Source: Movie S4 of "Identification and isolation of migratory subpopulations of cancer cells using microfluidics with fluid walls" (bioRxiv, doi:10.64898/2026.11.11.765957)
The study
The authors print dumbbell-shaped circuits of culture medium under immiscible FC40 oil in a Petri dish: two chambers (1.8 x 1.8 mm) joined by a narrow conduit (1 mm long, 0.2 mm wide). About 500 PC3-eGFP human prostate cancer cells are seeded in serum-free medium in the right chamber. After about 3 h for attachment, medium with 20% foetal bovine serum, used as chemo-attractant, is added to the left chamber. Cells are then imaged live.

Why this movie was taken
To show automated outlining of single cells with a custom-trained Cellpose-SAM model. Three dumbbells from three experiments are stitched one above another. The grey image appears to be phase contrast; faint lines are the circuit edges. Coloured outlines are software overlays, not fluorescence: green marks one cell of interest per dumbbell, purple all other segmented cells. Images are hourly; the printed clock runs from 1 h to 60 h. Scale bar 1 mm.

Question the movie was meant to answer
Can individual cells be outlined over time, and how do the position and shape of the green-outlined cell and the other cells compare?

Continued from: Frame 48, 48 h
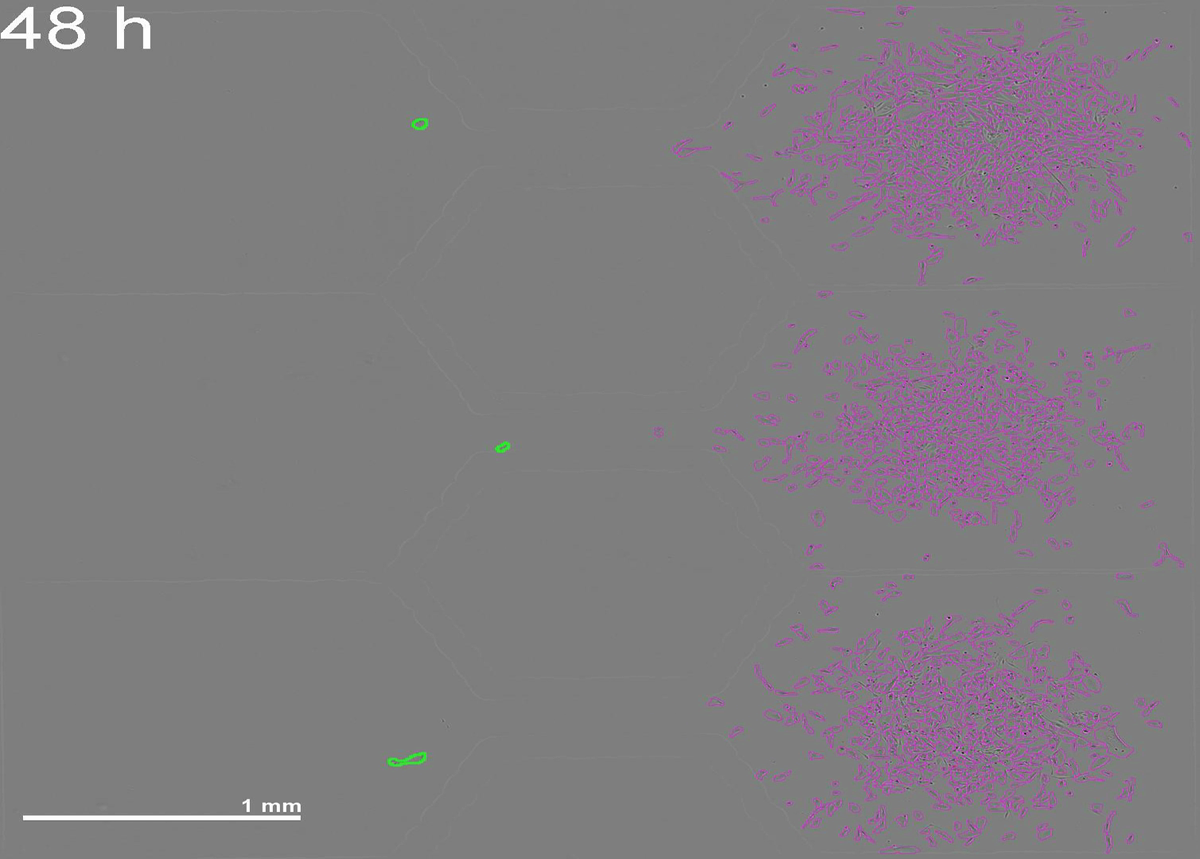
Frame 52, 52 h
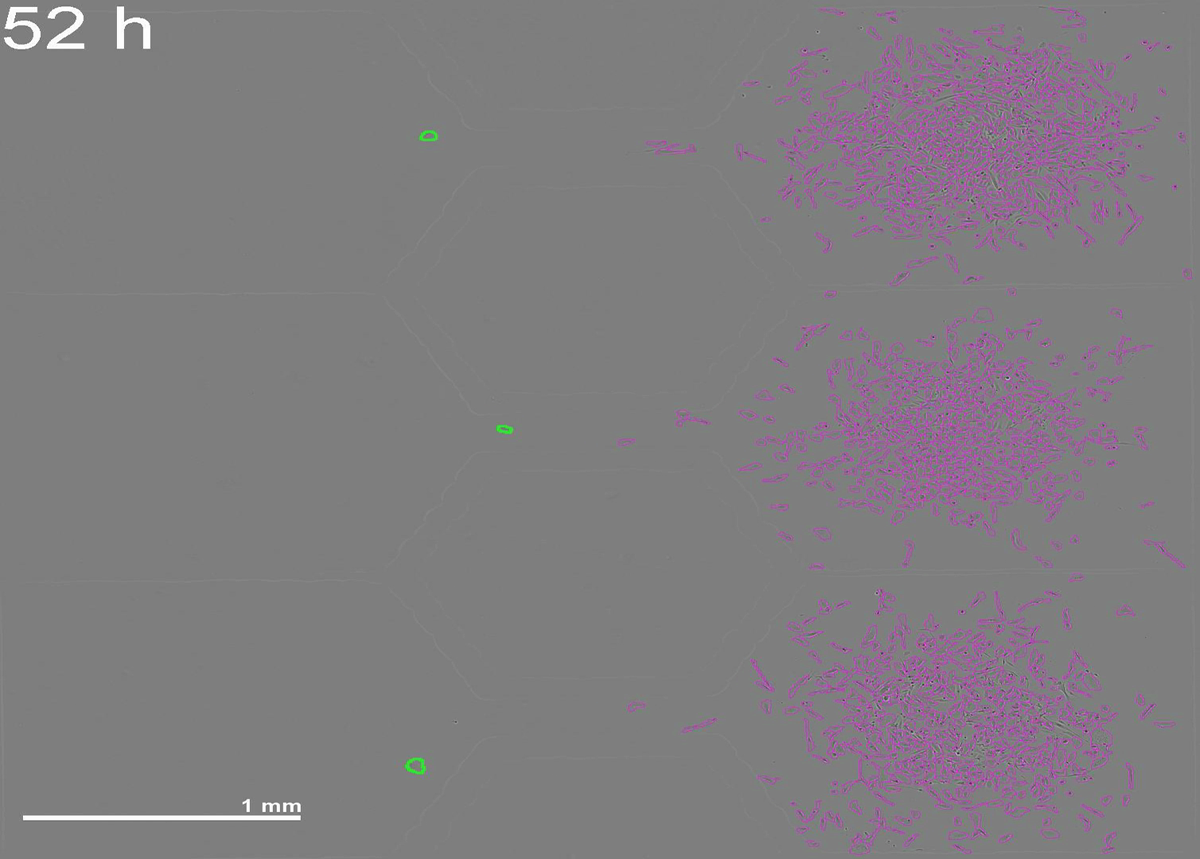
The three tracked cells all lose ground toward the conduit, while followers keep advancing. The small cell holds about 65-70 µm/h until it reaches its serum-side mouth at 50 h, then reverses at about 80 µm/h, ending at its earlier axial position but nearer the wall. As in its first reversal, its motor works while its polarity flips. The former wanderer stays compact, drifting crosswise and slightly back at 20-30 µm/h.

The leader keeps its two-lobed stretch at 49 h. By 50 h its rear has drawn in, leaving one rounded outline, which then slips back about 70 µm. This favours a single tensed cell over division or two touching cells. Myosin II probably closed the waist without a stable Rac-driven front. The material shed from its rear rounds into a small refractile body by 49 h and stays put, as expected of a fragment that cannot crawl.

A flatter gradient near the serum chamber could explain weak guidance, but spontaneous repolarisation would look similar.

Followers now occupy all three conduits: the lead one in the leader's circuit averages about 95 µm/h, the small cell's follower keeps near 40 µm/h with another entering behind it, and the former wanderer's group extends about 0.1 mm further.

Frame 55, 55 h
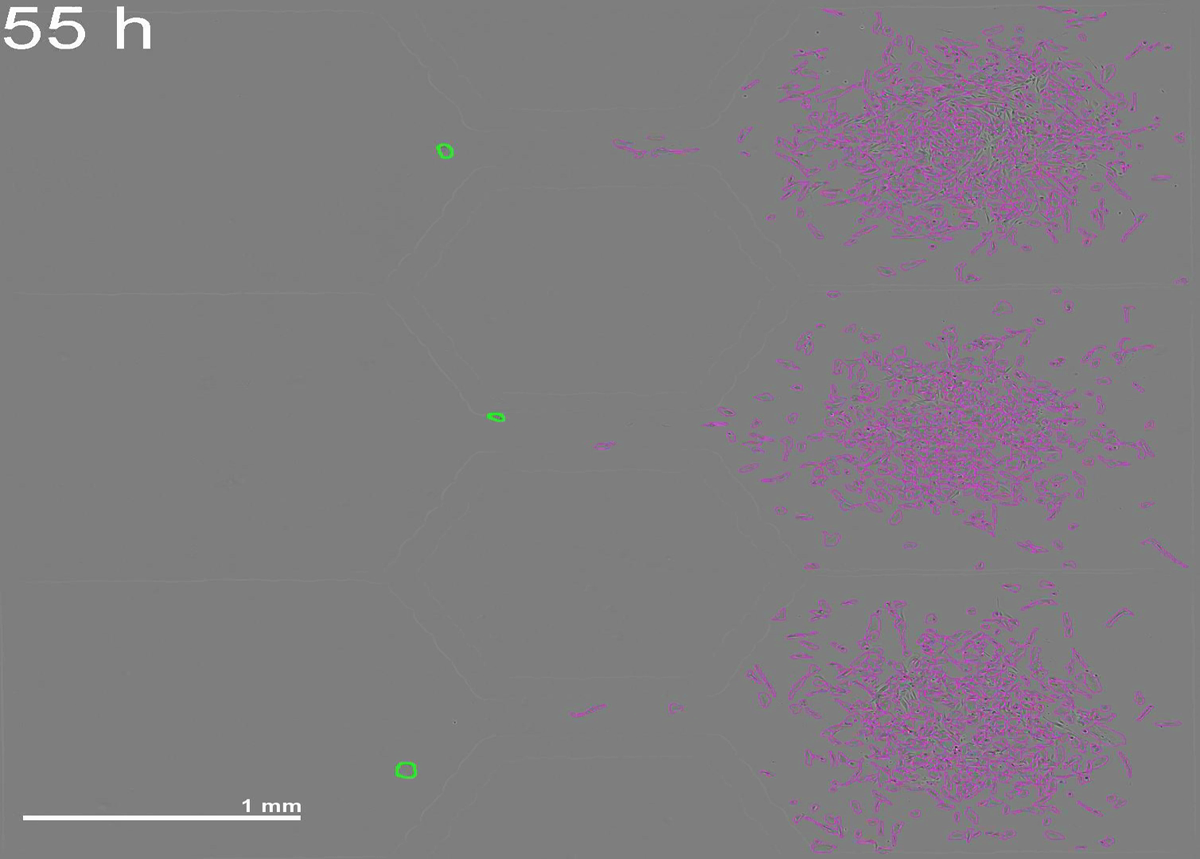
The tracked cells recover serumward movement in two circuits, while the former wanderer keeps retreating. The small cell slips back another 50 µm by 53 h, becomes compact and crosswise, then turns serumward, reaching about 60 µm/h as it lengthens along the conduit by 55 h. This second recovery suggests its front-rear axis is re-set, probably by Rac-driven protrusion; the nearby wall may help align it.

The leader stretches to about 0.14 mm at 53 h without net serumward travel. By 54 h its rear draws in, probably through myosin II contraction, leaving a rounded body about 50 µm nearer the serum chamber, which then only drifts sideways. The former wanderer stays compact and moves at about 35-60 µm/h back toward the conduit mouth, so it is motile but not serum-directed.

Followers also differ. The leader's front follower averages about 75 µm/h and the small cell's about 35 µm/h. In the former wanderer's conduit, the group's leading edge moves 0.16 mm forward because one compact cell overtakes slender neighbours, whose trailing end stays put. Behind the small cell's follower, the next outlines pull back to the threshold, so recruitment is reversible.

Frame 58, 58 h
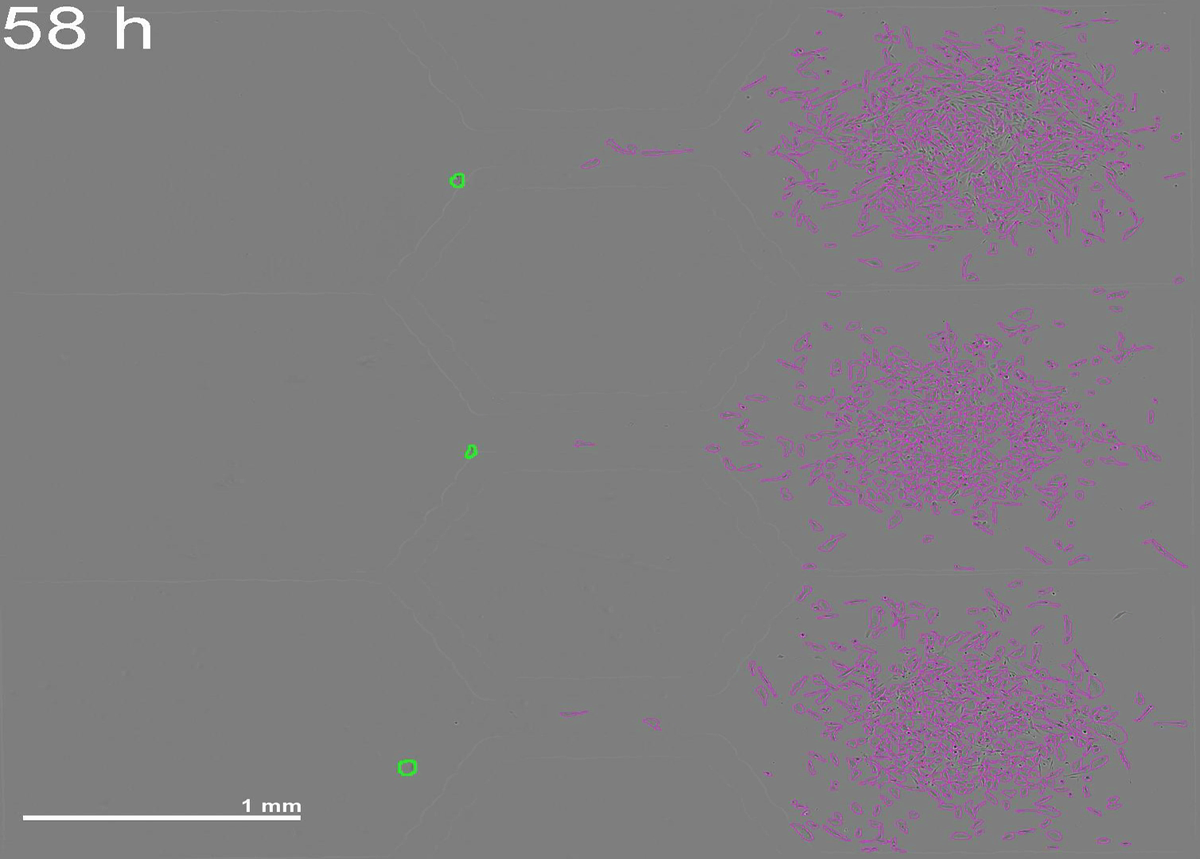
All three tracked cells keep moving while their direction loosens. The small cell makes the only clear net serumward gain, about 0.12 mm, but its path turns increasingly crosswise: it shortens, accelerates from about 65 to 115 µm/h and crosses its conduit mouth to the opposite wall, ending with its long axis crosswise. Its Rac-driven front has probably rotated rather than switched off, so the wall did not hold it in line. The former wanderer stays compact and speeds up from about 55 to 80 µm/h, first angling back toward the conduit, then moving crosswise to the funnel wall. The leader tapers at 56 h, slips back about 50 µm, then recovers most of it, consistent with unstable polarity. A flattened gradient could explain this, but so could spontaneous turning.

The followers still advance: the leader's front one slows to about 25 µm/h while the next holds about 40 µm/h, and the small cell's averages 30 µm/h. In the former wanderer's conduit, the overtaking cell separates clearly ahead of the slender ones, confirming several cells rather than one stretched cell.

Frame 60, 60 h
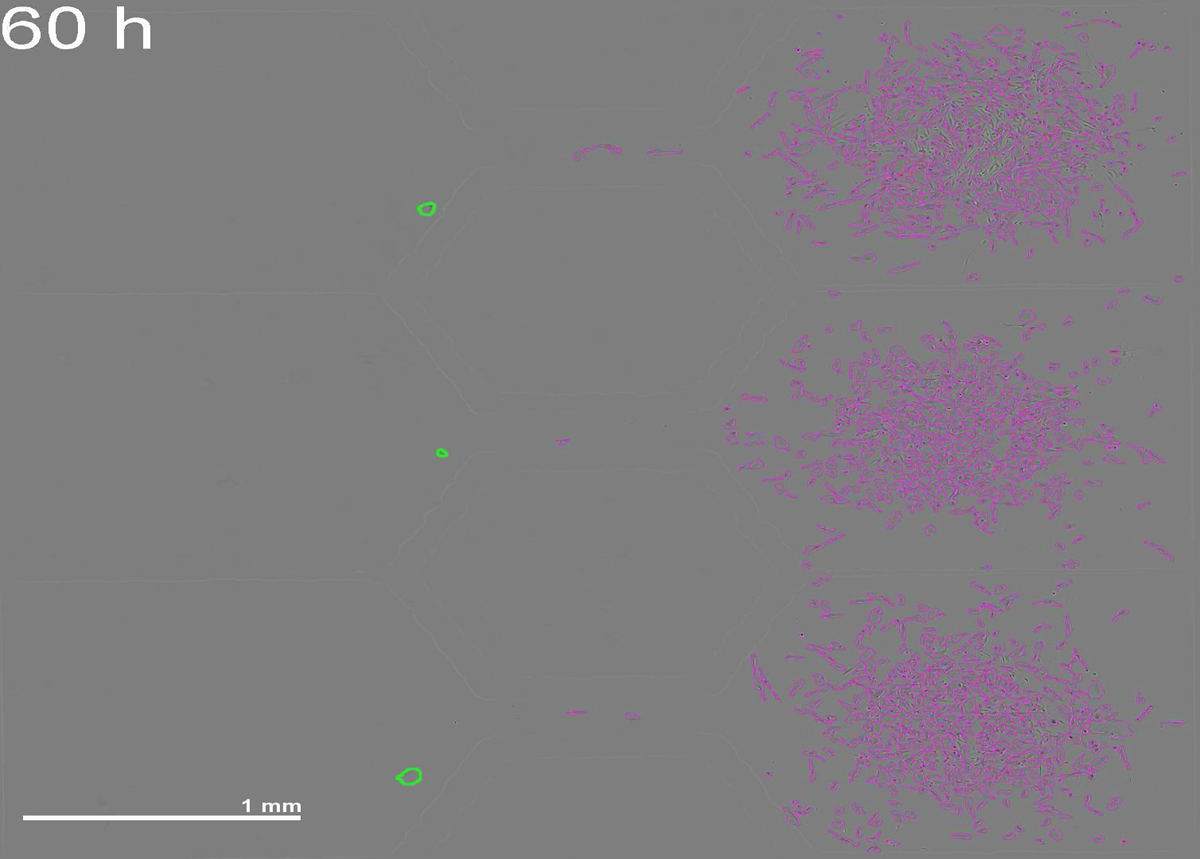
Two tracked cells recover serumward travel at the end while the leader stays nearly in place, so position and motility remain uncoupled to the last hour. The former wanderer reverses its retreat and is now fastest, moving about 140 then 100 µm/h while compact. Its path runs obliquely along the funnel wall, so contact guidance could explain it as well as serum sensing. The small cell turns from crosswise to axial by 59 h, then compacts as it leaves the wall, gaining about 140 µm overall. Probably a Rac-driven front re-formed and myosin II drew in the rear. The leader spreads, then points serumward by 60 h with little net travel, suggesting protrusion without traction.

Followers differ too: the small cell's covers about 50 µm/h, while the leader's front one stalls and the next closes in at nearly 50 µm/h. The former wanderer's front followers now share one arched outline, although they are still two cells merged by segmentation. Most cells never leave their seeded chambers, so three travellers cannot establish population chemotaxis.

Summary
PC3 cells crawl by linking front protrusion, traction and rear retraction. In other work these depend on Rac-driven actin, integrin adhesions and myosin II; serum can bias direction and raise speed. None of these molecules, nor the gradient, is visible here. Distances are scaled to the 1.8 mm chambers; read from the printed bar, they would be about 1.3 times too small along the conduit and 1.8 times too small across it.

At 1 h the cells form islands in the seeded chambers. By 8 h they scatter from several sides, as random outward migration would predict. The three tracked cells move toward serum by 12 h and enter their conduits by 23 h. They then travel in bouts, often at 50–120 µm/h, broken by stalls, turns and reversals. The leader leaves its conduit by 39 h and the former wanderer by about 40 h; the small cell reaches its mouth at 50 h, retreats, and passes it at about 58 h. A first follower enters by 39 h but backs out, and all conduits hold followers by 52 h. At 60 h the tracked cells have gained about 1.8–1.9 mm net, yet most cells remain in their islands.

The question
The movie answers this partly. Isolated cells can be outlined hourly: each tracked cell keeps an outline from seeded chamber (1 h) through conduit (23 and 34 h) to serum-side funnel (60 h). Outlines fail elsewhere. Crowded island centres contain unoutlined cells, thin followers lose and regain outlines while still visible (39–45 h), the leader's shed fragment is never outlined, and two followers share one outline at 60 h. Accuracy cannot be judged without manual contours.

Position separates the tracked cells clearly: they lead by 23 h, while others mostly stay behind. Shape does not. Tracked cells range from compact to over 0.3 mm long, and other cells are also compact or spindle-shaped. Size differs among the tracked cells: at 60 h the leader's outline encloses roughly 8,000 µm² and the small cell's roughly 1,600, with isolated neighbours around 3,000, yet all three average 54–60 µm/h. The crosswise squash exaggerates elongation along the conduit. Three chosen cells cannot establish population chemotaxis.

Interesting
1. The leader and former wanderer make almost no net serumward gain between 48 and 60 h, in the widening funnel. A flattened gradient or lost channel guidance could explain this; diffusion may also have evened out the two chambers by then. The stall is clear; its cause is uncertain. Image a fluorescent tracer of serum-protein size, and repeat with equal serum in both chambers.

2. The small cell reverses at 26–29 h and again after 50 h, at speeds matching its advances, and recovers both times. Polarity can therefore flip while motility persists. I am confident of the reversals, but not of whether they are spontaneous or reflect receptor desensitisation. Rac and myosin reporters, with and without a gradient, would test this.

3. The leader's anchored rear arm seems to tear off at 46–47 h, leaving material that rounds up by 49 h and stays there to 60 h, while the cell moves on. This is probably a fragment rather than a second cell. A nuclear stain and faster imaging would decide.

4. No tracked cell visibly divides in 60 h, although a neighbour in the leader's chamber probably does at 22–26 h, so hourly images can catch division. Migration might delay cycling, or non-dividing cells might have been chosen for tracking. Confidence is low with three cells. A FUCCI cell-cycle reporter and lineage tracking of travellers and island cells would test this.

